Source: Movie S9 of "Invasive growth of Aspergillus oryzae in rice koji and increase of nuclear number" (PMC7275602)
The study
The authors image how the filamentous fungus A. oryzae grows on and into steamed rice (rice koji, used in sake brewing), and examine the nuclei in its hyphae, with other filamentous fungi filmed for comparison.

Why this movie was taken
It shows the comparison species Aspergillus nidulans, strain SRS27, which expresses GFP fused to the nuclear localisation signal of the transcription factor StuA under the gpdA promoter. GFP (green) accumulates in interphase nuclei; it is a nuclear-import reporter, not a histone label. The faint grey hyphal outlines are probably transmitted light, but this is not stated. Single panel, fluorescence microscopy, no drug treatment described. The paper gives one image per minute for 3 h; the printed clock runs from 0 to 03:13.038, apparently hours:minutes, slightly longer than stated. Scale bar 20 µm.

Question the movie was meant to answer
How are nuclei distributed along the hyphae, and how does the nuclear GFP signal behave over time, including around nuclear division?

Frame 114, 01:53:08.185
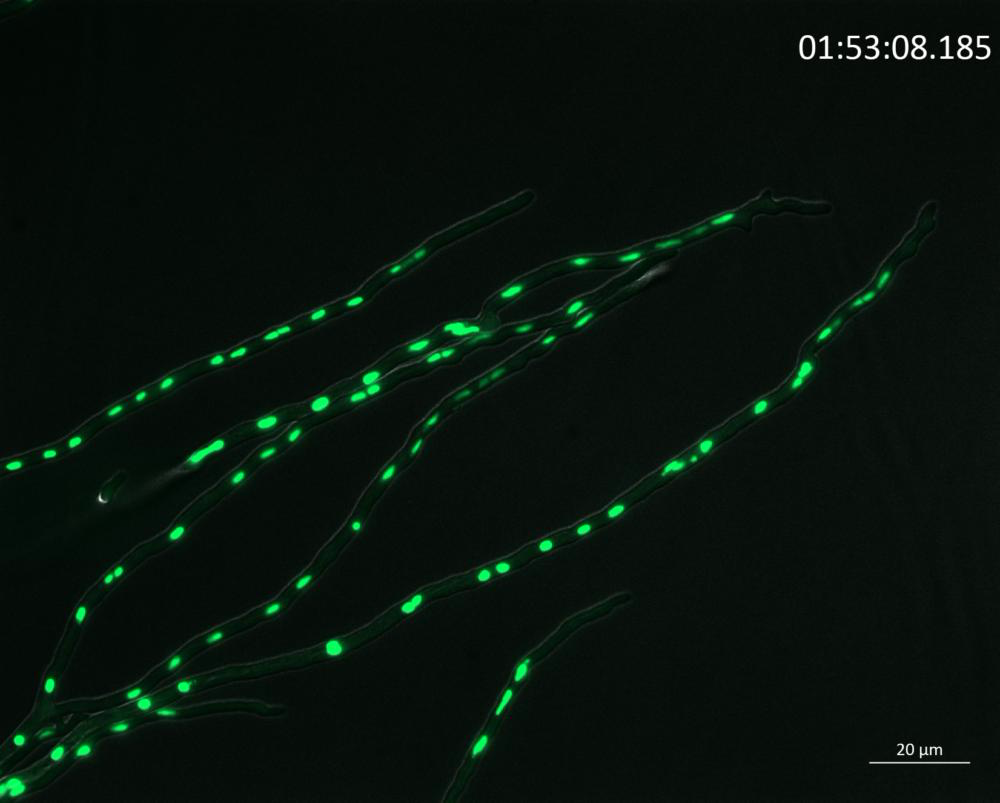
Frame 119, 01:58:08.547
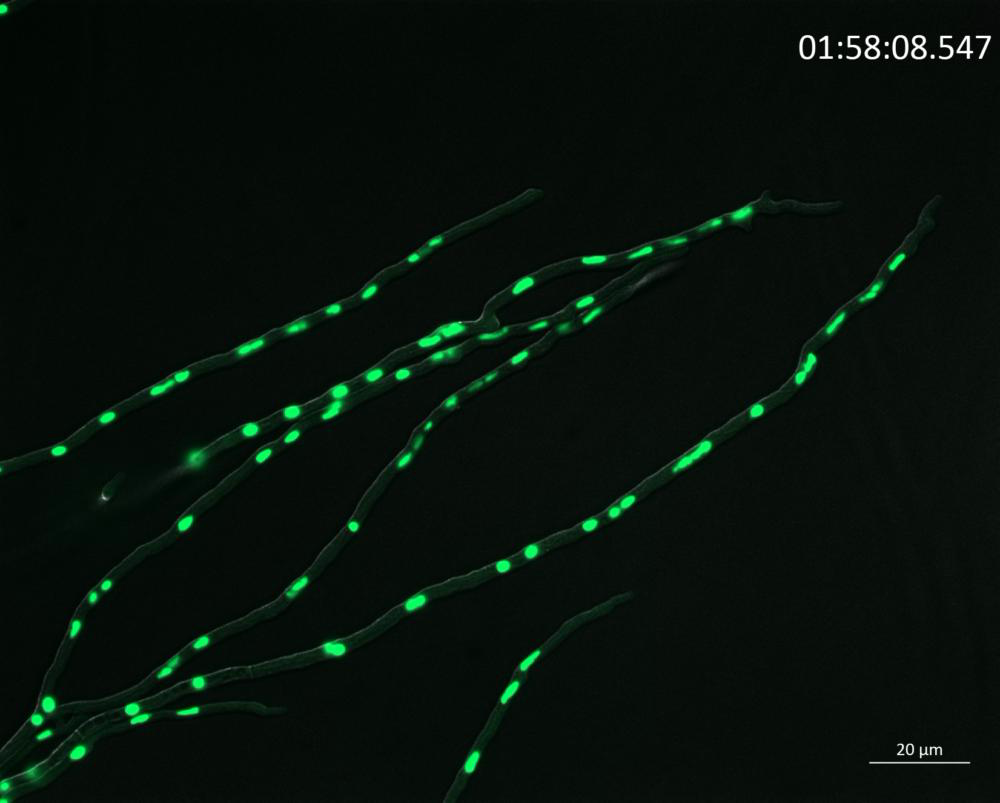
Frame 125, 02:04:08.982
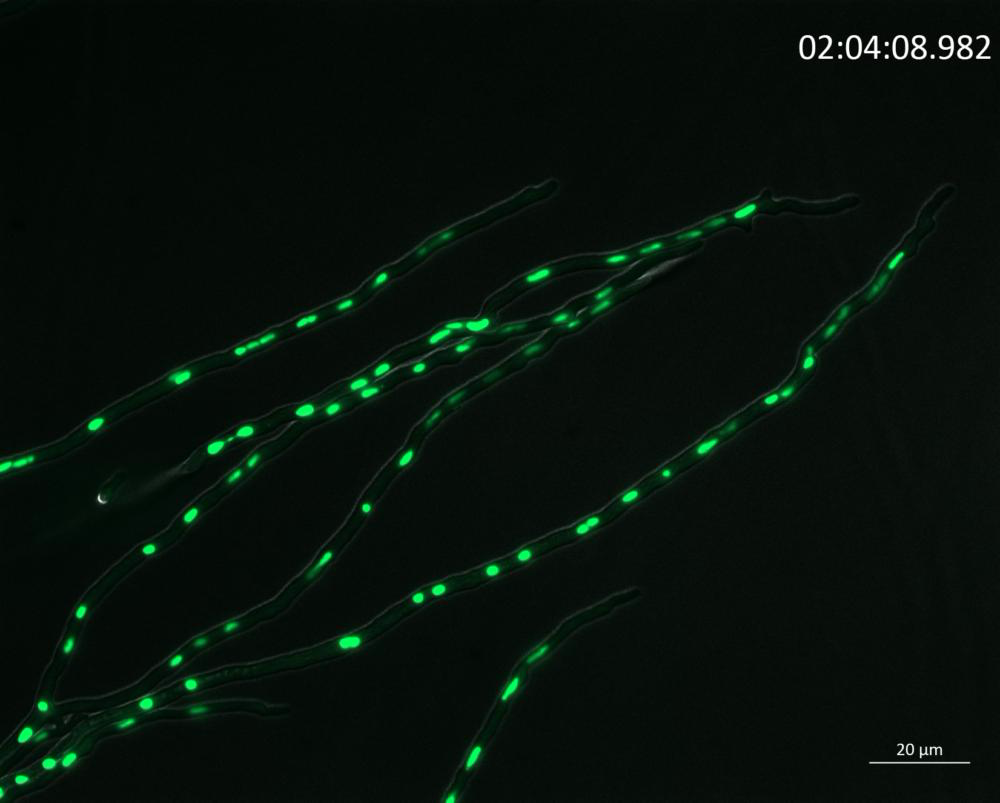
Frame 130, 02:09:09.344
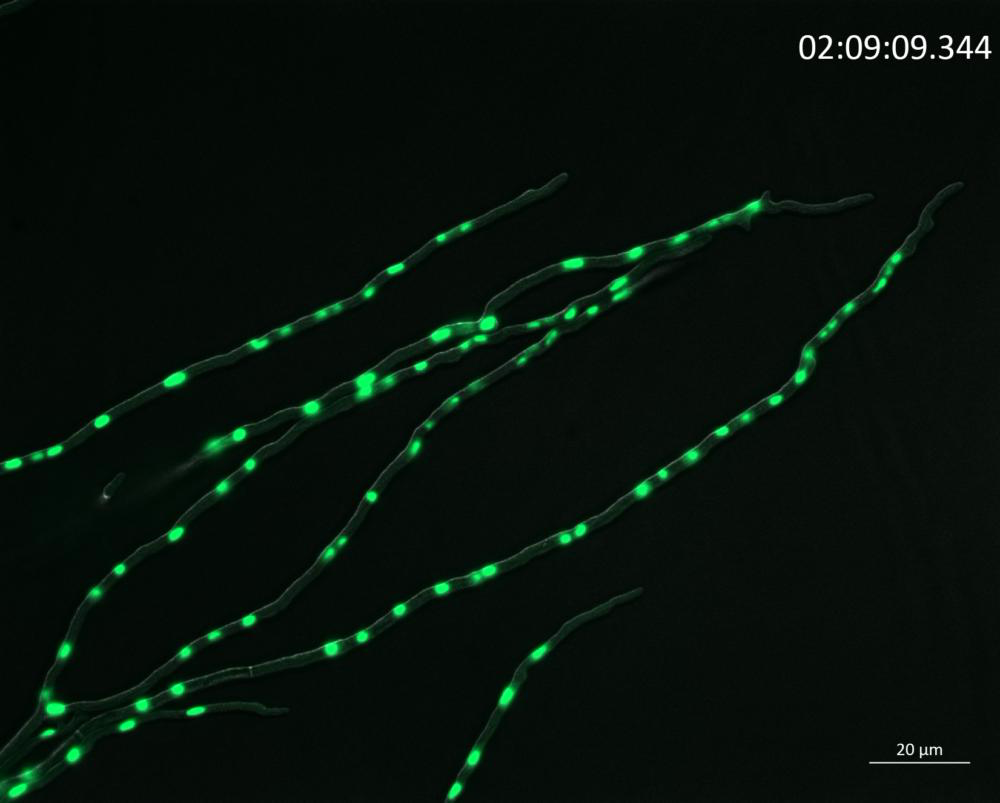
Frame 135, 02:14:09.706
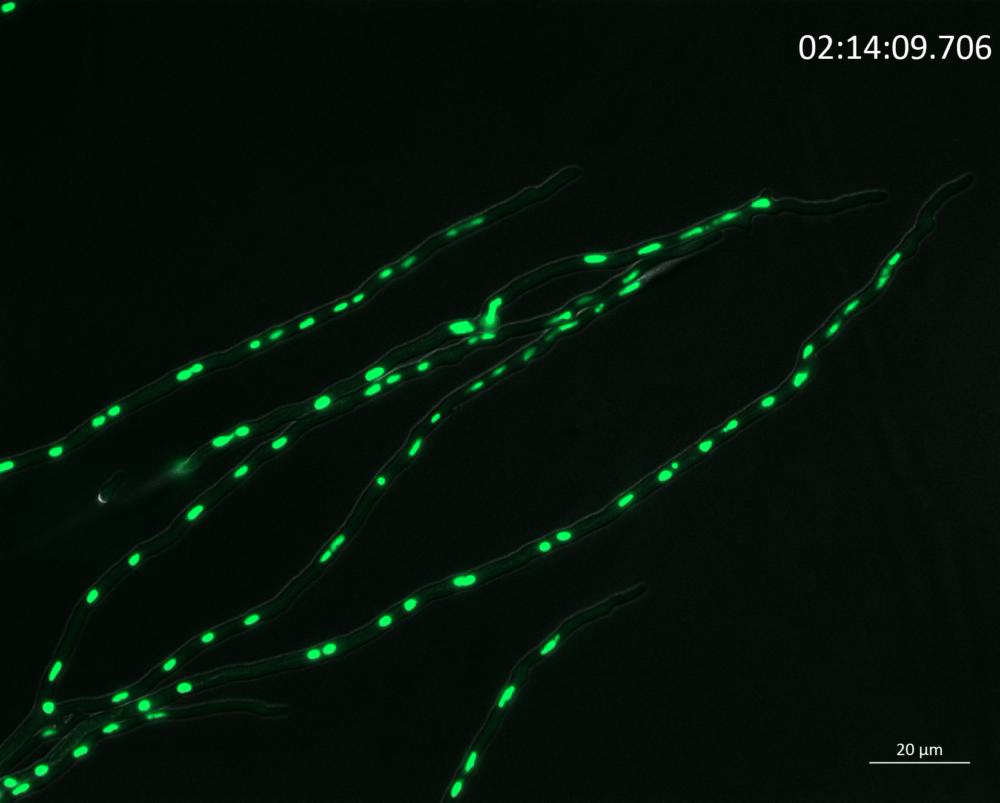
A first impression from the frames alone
Nuclei stop at the neck of the slender apex in interphase and first appear inside it after mitosis, as small daughters. Seen: the slender apex grew from about 110 min, while bright, large front nuclei stayed at the lobes until they released GFP at about 145-146 min. The nucleus-free apex lengthened to nearly 30 µm. By about 160 min small, faint nuclei lay inside it, and the trailing distance fell to about 15-16 µm. Inference: the neck may act as a size gate that large interphase nuclei cannot pass, or nuclei may move more freely while the envelope is open and the spindle is active. Either would make mitosis a reset of nuclear positioning. Against a simple gate, stretched interphase nuclei did pass this hypha's older swelling.

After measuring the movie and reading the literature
Fungal nuclei advance at division; no gate
In this mould the front nuclei trail the growing tip between divisions and reappear 12-20 µm further forward after division in all five hyphae followed, only one of which had to cross the lobed junction, so a narrow neck is not needed to explain it.

The first reader saw nuclei waiting at a lobed junction in the uppermost A. nidulans hypha, then appearing beyond it as small daughters after mitosis, and suggested a size gate. The sequence is partly right; the gate is not supported. What happens while GFP is dispersed cannot be tested with this reporter.

I straightened hyphae into kymographs and checked strips by eye. Before mitosis no labelled nucleus lay beyond the neck; after GFP returned, small dim nuclei lay at 122, 135 and 141 µm, and the lag behind the tip had dropped from about 24 to 13 µm. But the front nucleus had not stopped. It crept through the lobes at about 0.36 µm/min overall, with one slow spell of 0.14, and its leading edge reached the neck at frame 144, still advancing. The empty apex grew because the tip sped up from 0.26 to about 0.6 µm/min while nuclei did not.

Nor is a constriction visible. The neck is about 3.2 µm wide, the apex 3.0 and the trunk about 3.2, though the trunk value is noisy.

The same movie holds a control. The lower hypha made a similar kink at about 46-52 min. Its newly divided front nucleus stayed in the swelling during frames 53-58, then bright interphase nuclei moved through during frames 64-76 without a division. This is one junction, but it meets the reader's own refutation condition.

What remains is more general and weaker than it first looked. Across GFP release the front moved +18.8, +19.4, +20.2, +20.4 and +12.0 µm in five hyphae, over 8, 10, 8, 17 and 8 min. The largest interphase advances over matching windows in the same hyphae were 10.0, 13.4, 11.6, 18.2 and 12.4 µm. So three exceed clearly, one narrowly, and one not at all. The gap to the tip shrank in all five. Only one had to cross the lobed neck, so the neck is unnecessary. Spindle elongation and motor-driven separation are untested. Lag can also shrink without mitosis when tips slow. Two A. oryzae histone movies showed no clear comparable jump, with tips poorly visible.

The paper says nuclei move a lot after mitosis, as in A. nidulans, without measuring it here; Fig. 7a shows the lower-hypha case. The same reporter was followed in A. nidulans hyphae growing through 1 µm channels. Older A. nidulans nuclear-traffic papers were not accessible. Verdict: gate not supported; a modest, largely known post-mitotic advance, here given distances.

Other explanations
1. Size gate at the neck, opened by smaller daughters. About 4%. FOR: daughters are small and dim when first seen inside (1 event). AGAINST: neck about as wide as the trunk and wider than the nuclei; the front nucleus was at or entering it at frame 144; in the lower hypha (1 of 1 comparable junction) bright interphase nuclei passed a kink at about 153-155 µm, about 3.2-3.4 µm wide by outer walls (one automatic estimate, from 4 positions, was 2.6), over frames 64-76 without mitosis. There the freshly divided front nucleus stayed in the swelling during frames 53-58, opposite to the gate's prediction. Upper also passed its own older kink in interphase.

2. Local slowing in the lobes, not size-based. About 15% as a contributor. FOR: 0.14 µm/min at frames 119-129 with tip at 0.62; the lower-hypha front also paused in its swelling at frames 53-58, so swellings rather than necks may slow nuclei. AGAINST: in upper it recovered to 0.37 without mitosis.

3. Changed tip speed. About 75% as the cause of the long empty apex. The tip went from 0.26 (frames 68-102) to about 0.6 µm/min while nuclei stayed near 0.36. Compatible with the best explanation; does not explain the advance across mitosis.

4. Ordinary interphase-speed drift hidden while GFP is dispersed, with no extra mitotic advance. About 20%. FOR: mid2 (+12.0 against 12.4) and upper's earlier fast growth (18.2 against 20.4). AGAINST: top-left, lower and mid1 exceed their interphase maxima by about 6-9 µm.

5. Nuclei already in the apex but invisible before frame 144: about 2%. During frames 147-160 they are necessarily invisible.

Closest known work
NEAREST: PMC7275602 (source, opened): same movie; says nuclei move a lot after mitosis, as in A. nidulans. Left as new: only the distances in five hyphae and the lack of a neck effect.

PMC8092280, Fukuda 2021 (passages opened): A. nidulans with StuA-NLS GFP nuclei grew into and through 1 µm channels, narrower than this apex, with a kymograph. Same reporter and question of narrowness. The passages read do not relate nuclear entry to mitosis; its figures were not viewed.

PMC6775453, P. palmivora (passages opened): daughters move apart after division; nuclei reroute to nucleus-poor hyphae and stretch; cites M. oryzae nuclei squeezing through a very narrow peg. Different organism.

PMC6095493 (passages opened): A. nidulans nuclei carried by dynein to even spacing; about histone exchange.

PMC12456952 and PMC4492595: passages opened, no matching result in them.

Suelmann 1997 (nuclear traffic in A. nidulans) and Fiddy & Trinci 1976 appear in reference lists but were not open to me; they are the likeliest earlier reports, untested.

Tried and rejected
Size gate: rejected by neck width and interphase passage in the lower hypha. 'Stopping' at the lobes: rejected by front tracking (one slow spell kept). Uniform ~20 µm mitotic jump: first seen in 3 hyphae, then narrowed after adding two more, because mid2 moved only 12 µm. Two automatic values in a check (mid2 frames 20 and 35) were discarded as failed peaks and are not used. A. oryzae S10 front track: noisy, 128 px = 20 µm, roughly 687 to 698-726 px over frames 23-33, a few µm, no clear jump. S11: by eye only, front moves little. Bottom hypha: no mitosis seen, used only for interphase lag.

